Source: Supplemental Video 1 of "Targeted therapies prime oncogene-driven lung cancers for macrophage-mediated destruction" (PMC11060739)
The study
The authors culture human lung cancer cells carrying driver mutations together with primary human macrophages, add targeted drugs and/or an antibody that blocks CD47 (a surface protein that inhibits macrophage phagocytosis), and follow the cancer cells over days.

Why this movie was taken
It is the vehicle-control condition (no targeted drug, no anti-CD47) of a long-term coculture series; companion movies show the EGFR inhibitor gefitinib, anti-CD47, or both. The cells are PC9, a human EGFR-mutant lung cancer line, stably expressing GFP (green). The macrophages, grown from blood monocytes with M-CSF, are present but unlabelled, so they are not seen in this channel. Single panel, whole-well imaging of the GFP channel on an Incucyte S3, one image every 4 h; the printed clock runs from 0d 0h to 8d 8h. Scale bar 1.00 mm; printed field 2.86 x 2.87 mm. The green area is used as a measure of how much cancer cell material is in the well.

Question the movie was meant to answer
How does the GFP+ cancer cell population change over about 8 days with macrophages present and no drug treatment?

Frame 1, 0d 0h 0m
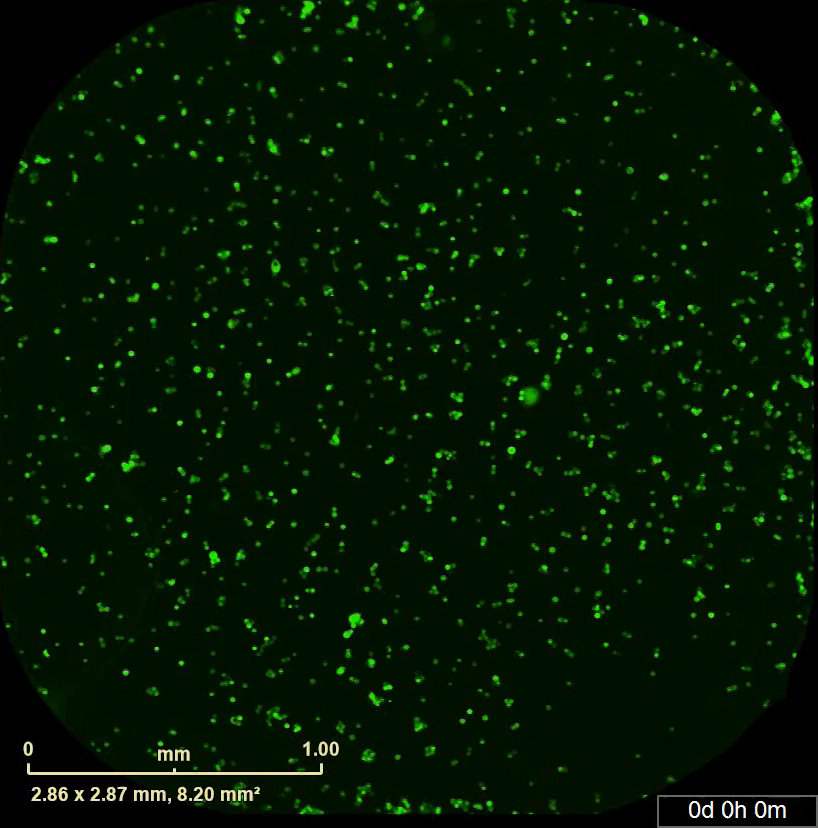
PC9 lung cancer cells are starting this coculture as a sparse population that has yet to build a layer. Most are separate, compact, rounded bodies roughly 20 µm across, with some pairs and small clumps scattered over the well and mostly bare of GFP between them. Rounding suggests recent plating, before adhesions have matured and the cells have flattened; a few irregular outlines may be cells starting to spread or tight clumps. At least one far larger GFP+ body, about 60 µm across and slightly blurred, already lies near the centre, so giant cells probably came in with the plated population. GFP brightness varies from cell to cell, probably through differences in expression and cell thickness.

From other work, PC9 cells carry an EGFR exon 19 deletion that keeps the receptor signalling without normal ligand control, driving growth and survival through RAS–ERK and PI3K–AKT. Macrophages share the well but are unlabelled, so the dark spaces are not necessarily empty. They can engulf tumour cells, but CD47 on a cancer cell engages SIRPα on the macrophage and, through SHP-1/2 phosphatases, restrains engulfment.

With neither gefitinib nor anti-CD47, both oncogenic signalling and this brake should stay intact. The experiment therefore asks whether division outpaces death and any baseline phagocytosis. GFP area reports only that net balance, and it also rises when cells spread, so early gains need not mean division.

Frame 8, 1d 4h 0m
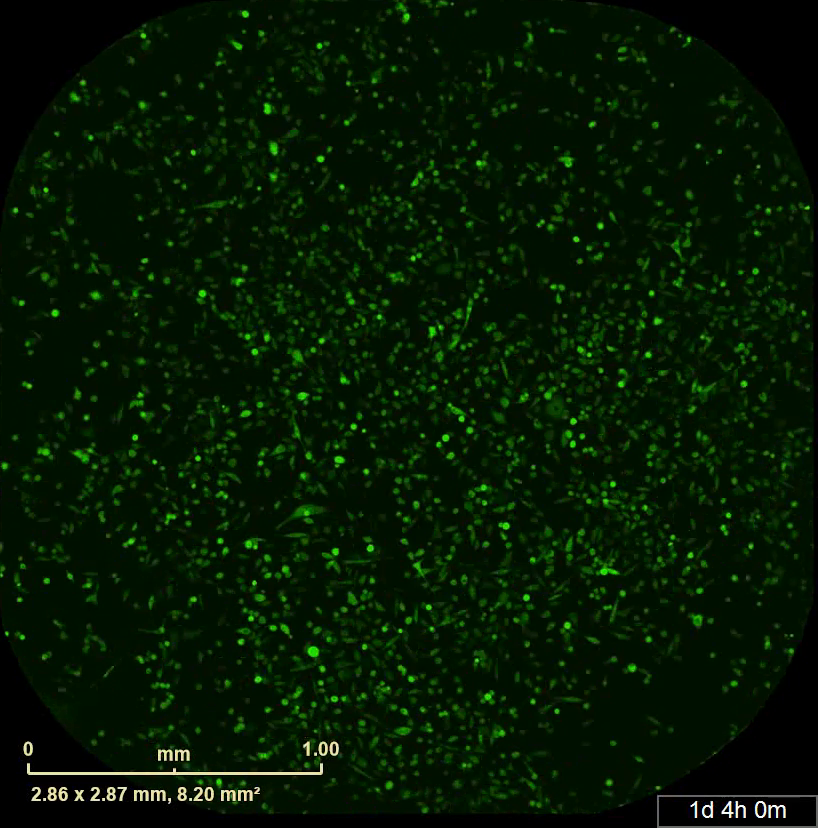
The PC9 cells have attached, dispersed and begun expanding, so GFP+ cells now clearly outnumber those at the start. In the first 8 h, compact clumps loosen into groups of separate cells. By 16 h many cells are spindle-shaped and dimmer, probably because integrin adhesion and actin-driven protrusion spread their GFP through a thinner body. Density keeps rising to 28 h, most strongly in the central and lower well, while patches near the margins stay sparse.

Dispersal reveals cells once hidden in clumps and late settling may add some, but the continued rise after spreading makes division the likeliest main source, as expected with EGFR signalling uninhibited. Bright round cells could be in mitosis, loosely attached or dying; 4 h sampling cannot separate these. A few very large, long-tailed cells, one roughly 150 µm long, may be polyploid PC9 or, less likely, macrophages carrying engulfed GFP. Any baseline phagocytosis is not holding the population down.

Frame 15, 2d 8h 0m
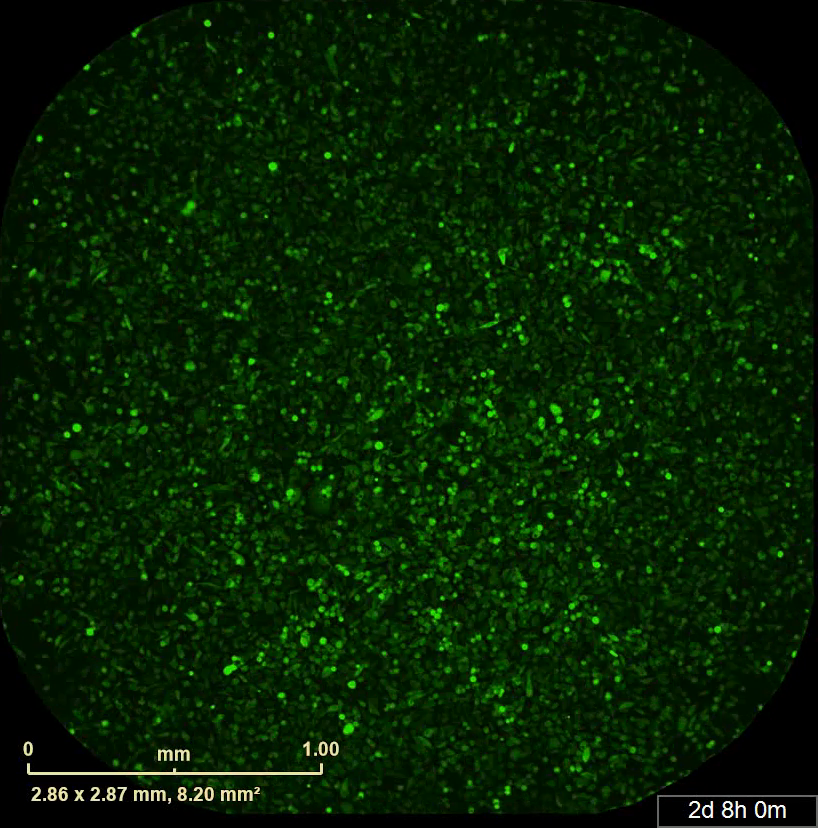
The PC9 population has grown from scattered cells into a nearly continuous layer, so division is still outpacing death and any baseline engulfment. Sparse patches near the well margins start filling by 1d 16h and are mostly occupied by 2d 0h. Migration probably helps, but density rises in the centre too, so redistribution alone cannot explain the gain. An apparent doubling or more in 28 h fits about one or more rounds of division, as expected with mutant EGFR signalling uninhibited.

Crowding now leaves many cells shorter and tightly packed, with fewer isolated spindles. Bright round cells stand out against the dimmer, flatter layer; some are probably mitotic, others dying or loosely attached. One very large cell seems to round up by 1d 8h and spread again, which could be attempted division, though its identity across 4 h gaps is uncertain.

Coverage changes less after 2d 0h as free space runs out. From here GFP area may plateau while cell number keeps rising.

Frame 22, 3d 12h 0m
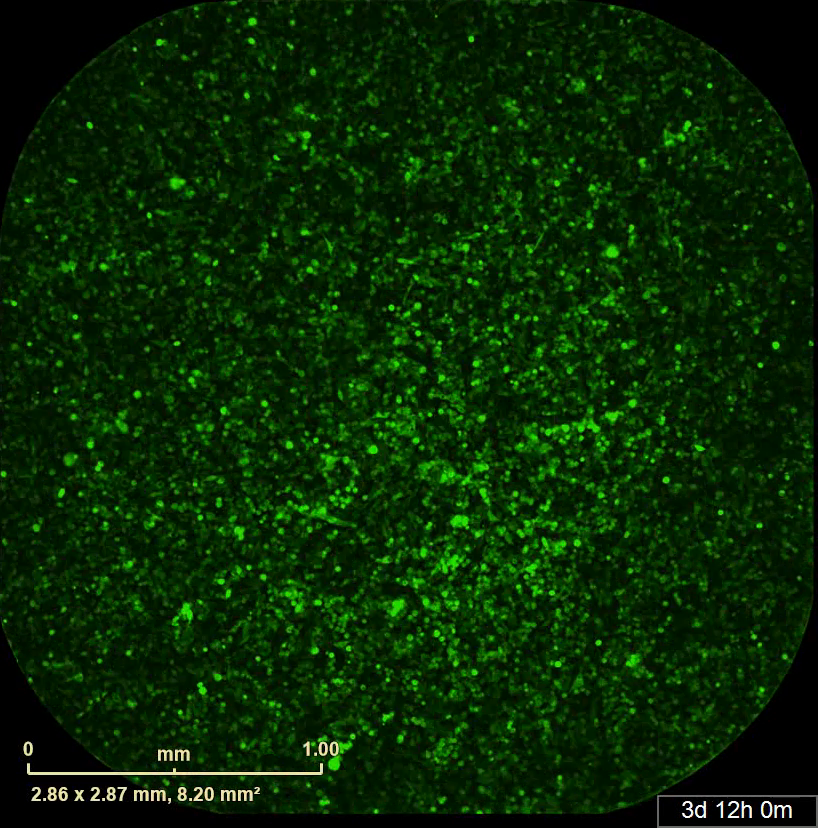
The PC9 population is shifting from covering the well to crowding and probably piling up. Open space was already scarce, and cells now look smaller, rounder and more tightly packed, with few spindles left. From about 3d 0h, brighter groups build up in the central and lower well, where density was highest earlier. By 3d 8h to 3d 12h they form irregular clusters and short cords, with dimmer gaps between them.

Continued division on a full surface probably drives this: mutant EGFR signalling can sustain growth despite contact, so daughters are squeezed upward and overlapping cells add their GFP. Some cells appear as rings, perhaps because they sit above the focal plane. Loosely attached or dying cells could also collect there, and unlabelled macrophages may occupy the gaps or gather cells into clusters.

The population is still growing, but more slowly: total GFP rises by roughly a third over these 28 h, against a doubling in the 28 h before. The gain is largest in the crowded centre but also present toward the margins, so cells gathering inward cannot explain it, and any baseline engulfment is not keeping pace with division. Brightness and clustering now change more than coverage, making GFP area a weaker guide to cell number.

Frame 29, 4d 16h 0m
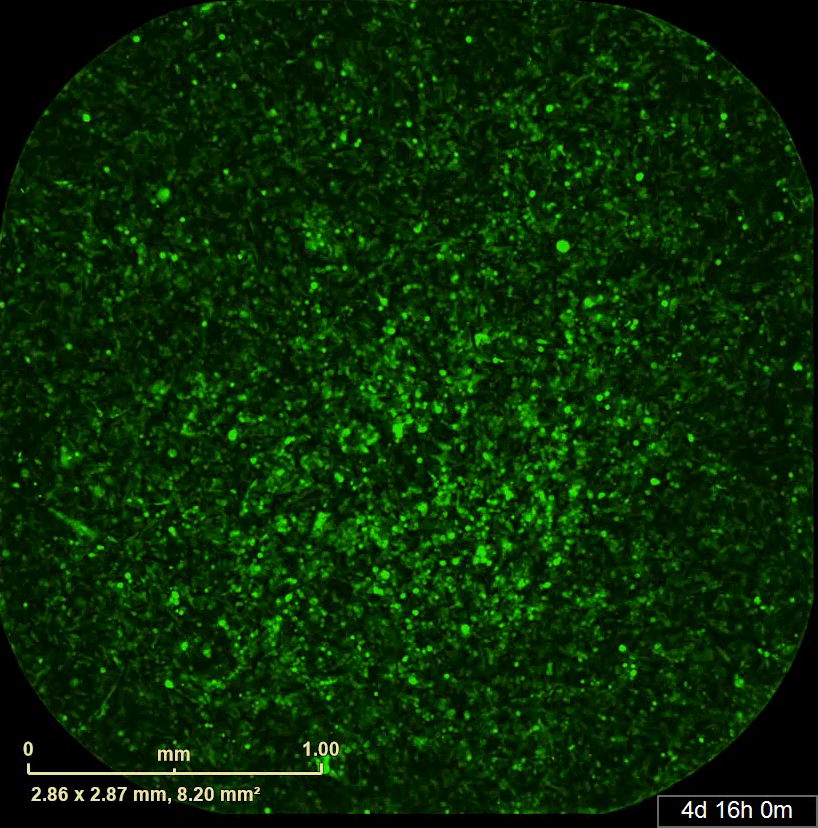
The PC9 population has probably reached a plateau, with division roughly balanced by death, detachment and any engulfment. Total GFP edges up about 5% to 4d 0h and then stays level, in the crowded centre and toward the margins alike. Crowding, nutrient depletion and acidification could slow the cycle even with mutant EGFR active, though cells hidden by overlap may dim one another and mask a small gain.

The layer is still mobile. Bright clusters in the central and lower well change shape and place between 4 h images, so the piled cells behave as loose, shifting aggregates rather than fixed mounds. By 4d 16h they are more broken up, and more short, elongated cells show toward the margins, so some cells probably remain adherent and motile.

A few giant cells persist. One at the left is stretched out. Another in the upper right has already rounded up by 3d 0h and stays rounded throughout this interval, at first shifting by up to about 0.1 mm between images and from 4d 12h holding nearly still as a smooth sphere about 45 µm across. Such long rounding, with early drift, suggests a loosely held, arrested or dying cell rather than a quick division. Macrophage clearance, if occurring, is not producing visible net loss.

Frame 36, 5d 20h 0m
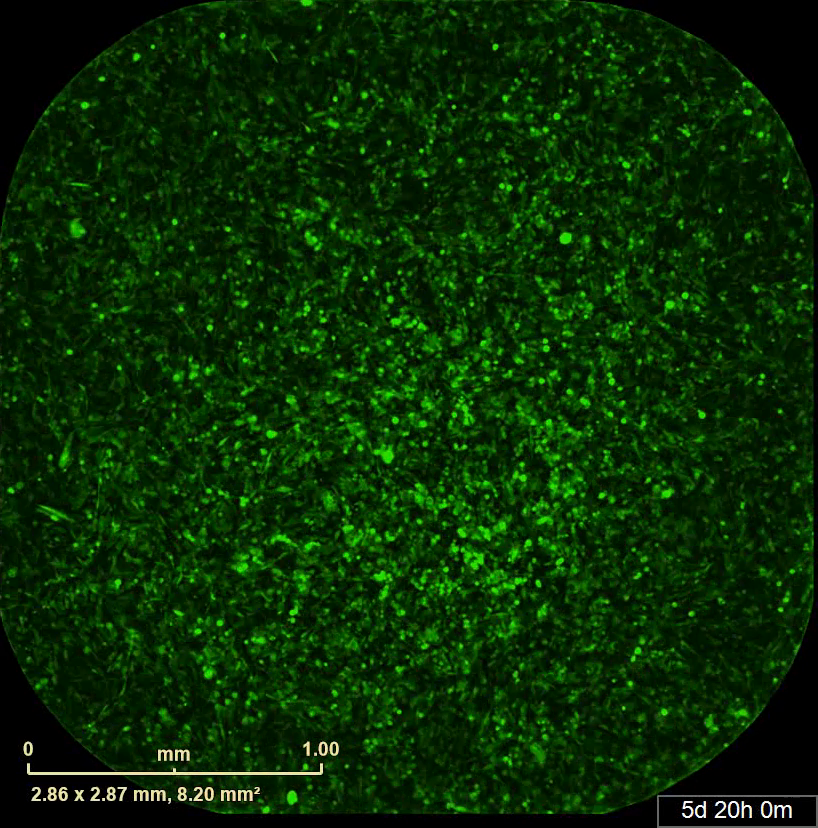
The PC9 population stays level at first and then starts a slow net gain: total GFP is unchanged to about 5d 0h, then climbs in every image to about 7% higher by 5d 20h, in the centre and toward the margins. An unopposed doubling would brighten the layer far more, so most cells have probably slowed their cycle, or losses nearly match division. More GFP per cell could also contribute to so small a rise.

Bright clusters keep breaking and re-forming in the central and lower well, while more cells look elongated, often in short, locally aligned streaks toward the margins. Crowded motile cells commonly align this way; macrophage-derived cues could contribute, but a focus change could also sharpen outlines.

One giant cell in the upper left shifts stepwise about 0.3 mm toward the margin, roughly 11 µm/h, consistent with active migration. The giant sphere in the upper right is still round, now nearly three days after it rounded up, far too long for normal mitosis. Its retained GFP argues against membrane rupture, leaving mitotic arrest or poor adhesion possible, and it has not been cleared.

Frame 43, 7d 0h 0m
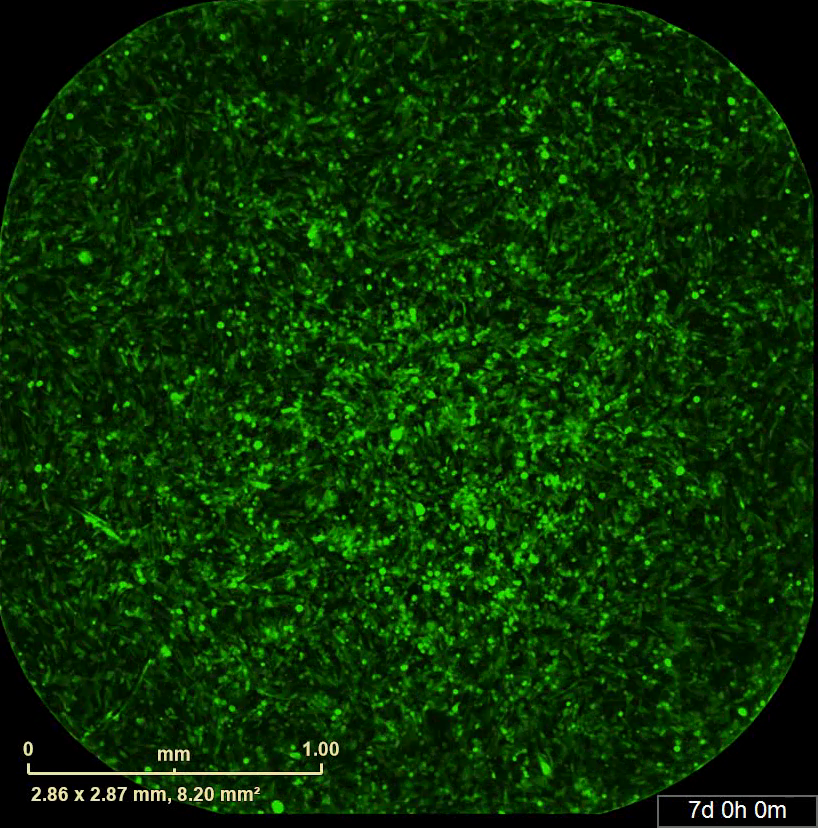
The PC9 population is slowly gaining again within a layer that already covers the well. Total GFP rises about 14% over 28 h, in the centre and toward the margins alike, while coverage barely changes, so the gain comes from a denser or brighter layer rather than newly occupied space. Slow division outpacing losses is the likeliest cause; more GFP per cell could add to it. At this pace a doubling would take about six days, far slower than the roughly one-day doublings early on.

More cells toward the margins are elongated and aligned with neighbours in short streaks, extending the earlier trend; crowded, motile cells probably guide one another by contact. Rounded cells and shifting clusters remain most concentrated in the central and lower well, though bright round cells also become more common toward the margins.

Individual giant cells are less stable than the population. The long-lived sphere in the upper right turns irregular by 6d 4h and is no longer recognizable by 6d 8h. Death, detachment, respreading or engulfment could explain this; without labelled macrophages, phagocytosis cannot be assigned. Near the centre, another giant cell rounds up by 6d 16h and stays round through 7d 0h, while the long cell at the left moves roughly 0.17 mm inward, consistent with continued migration.

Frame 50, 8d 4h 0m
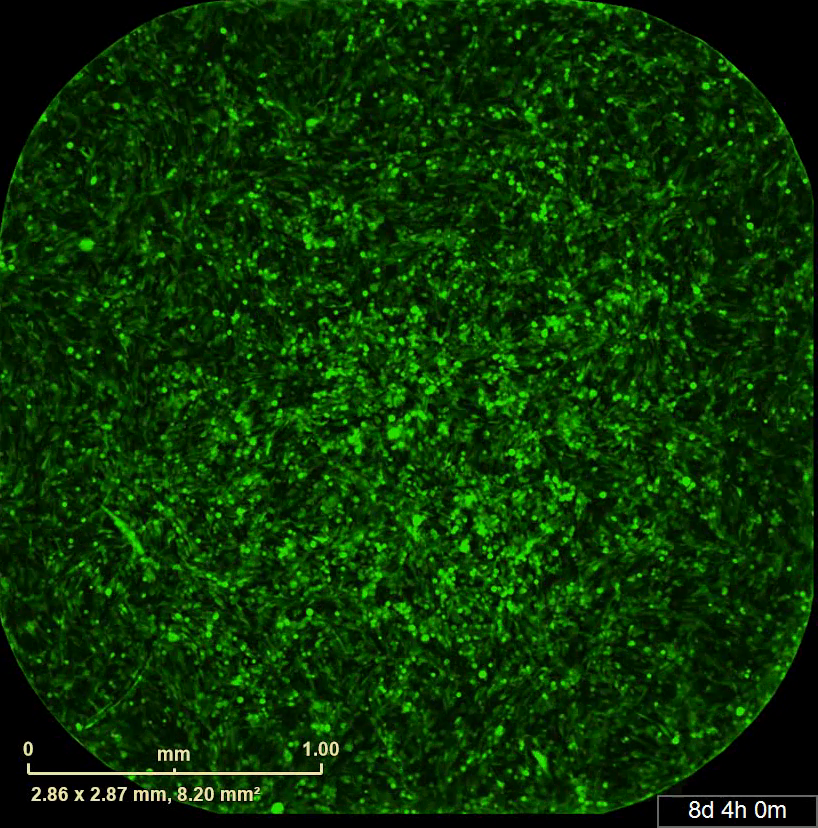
The PC9 population continues its slow net gain: total GFP rises about another 9% over 28 h, with the layer already covering nearly all the well. The gain appears in the centre and toward the margins, which fits slow division still exceeding losses; overlap and changes in GFP per cell keep it from being a direct cell count.

Small, bright round cells become gradually more numerous, most in the central and lower well, where they group in shifting clusters, but also toward the margins. They are probably squeezed out of or loosely attached to the crowded layer; mitotic and dying cells could be among them. Toward the margins, elongated cells keep their aligned streams, so adherent cells are still ordering by contact.

The long giant at the left turns to a steeper angle by 7d 20h and moves only about 0.1 mm, while one rounded giant below the centre becomes irregular by 8d 0h, its fate unclear.

Overall, untreated PC9 cells expand quickly for about three days, pause around 4d 0h to 5d 0h, then gain slowly. Macrophages do not visibly clear them, though without a macrophage-free well, partial restraint cannot be excluded.

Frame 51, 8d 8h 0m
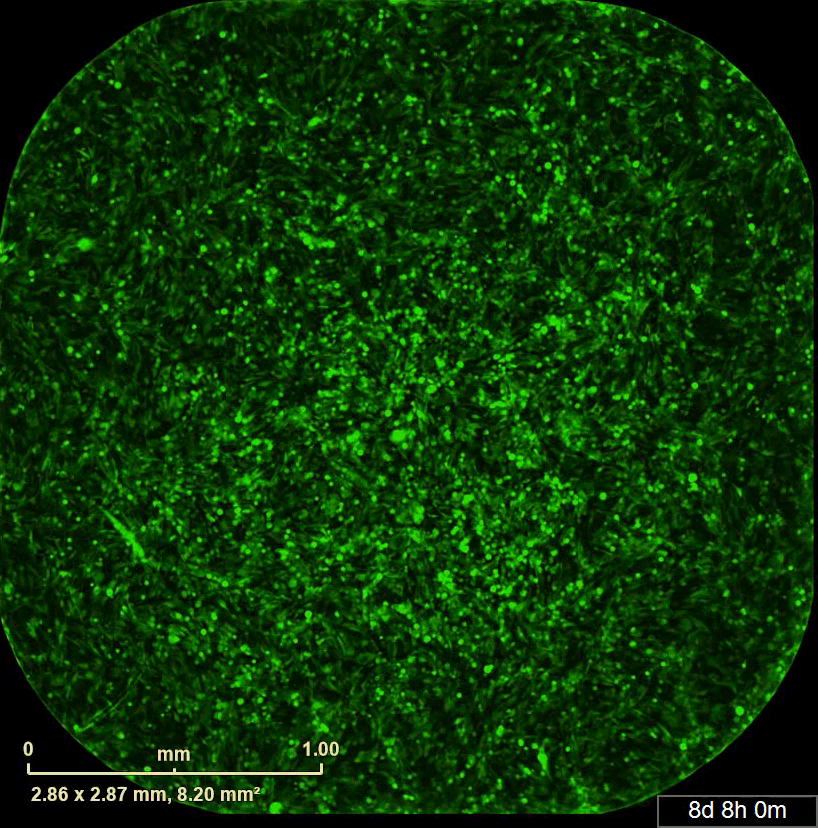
The PC9 population shows no further change in the last 4 h: the layer stays dense, with no gain or loss larger than the usual variation between images. That is expected, because even a freely cycling PC9 culture would complete only a fraction of a division in this time, and this crowded layer is gaining far more slowly.

The cells are still rearranging locally. In the crowded centre, small round cells regroup and clusters change outline while the dense region stays in place, which fits weakly held cells shifting over a more anchored layer. Toward the margins, the elongated cells keep their aligned streams.

The long giant at the left barely moves or turns, so its migration has probably paused. The rounded giant near the centre persists. At the lower left, a long, thin, gently curved strand near the well edge keeps its place and course; the far end is fainter than 4 h earlier, too small a change to call retraction. Persistent GFP in these giants shows that they have not been cleared, but cannot show whether they still divide. With macrophages present and no drug, the cancer cell layer ends intact.

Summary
Mutant EGFR signalling, left uninhibited here, is known to drive PC9 growth and survival, while intact CD47–SIRPα signalling restrains macrophage engulfment; in other tumour cells, EGFR activation also stabilizes CD47 through c-Src [PMC10520678], so the two may be linked. The PC9 cells began as sparse, rounded cells and small clumps at 0d 0h, then attached, dispersed and became spindle-shaped by about 16 h. Total GFP doubled by 1d 4h and again by 2d 8h, a pace of about one day per doubling that makes division the likeliest main source, and by 2d 0h to 2d 8h the cells formed a nearly continuous layer. It then rose by a further third to 3d 12h as the crowded cells formed bright clusters, probably by overlapping. Net gain stopped from about 4d 0h to 5d 0h, then resumed slowly, adding roughly another third by 8d 8h. Crowding and nutrient depletion probably slowed cycling, or losses partly offset division. Meanwhile the cells stayed motile, with shifting central clusters and aligned streams toward the margins, and the layer ended intact.

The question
With macrophages present and no drug, the GFP+ PC9 population expands strongly for about three days, pauses around 4d 0h to 5d 0h, then gains slowly to 8d 8h, with no sustained net decline. The movie answers this clearly for the direction of change: 0d 0h against 2d 8h shows the expansion, and 4d 16h, 7d 0h and 8d 8h show persistence with slow gain. It answers only partly for cell number, because spreading inflates early area, overlap hides later gains, and GFP per cell may change. It cannot by itself say what macrophages contributed: they are unlabelled, and without a macrophage-free well, partial restraint or even growth support remains possible. The companion anti-CD47 well helps: there, much of the well loses its GFP+ cells by 4d 12h, and coverage stays at less than half of that reached here. Macrophages in this system therefore probably can remove PC9 cells once CD47 is blocked, and their failure to do so here fits an intact CD47 brake.

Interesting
1. Rare giant GFP+ cells persist and migrate. One moved about 0.3 mm, and another stayed rounded for about three days, from 3d 0h to 6d 0h, before being lost from view. They could be polyploid PC9 cells, which might matter for drug tolerance, or macrophages carrying GFP; a body about 60 µm across already present at 0d 0h favours the first. I am confident they exist, but not of their identity. DNA-content staining with CD45 or CD68, and faster imaging, would test this.

2. Cells toward the margins become elongated and form aligned streams; their alignment rises from about 4d 16h to 7d 0h and then holds. Contact guidance is the likeliest cause; a mesenchymal shift promoted by macrophage TGF-β is possible. I am fairly sure of the alignment, but not the cause. Macrophage-free wells, TGF-β receptor inhibition and E-cadherin/vimentin staining would separate these.

3. Small round cells concentrate in shifting clusters in the central and lower well and become more numerous through the late slow gain. They may be extruded, mitotic or dying, or gathered by macrophages. The pattern is moderately certain, though early density and focus contribute. Annexin V, phospho-histone H3, labelled macrophages and confocal stacks would distinguish these.

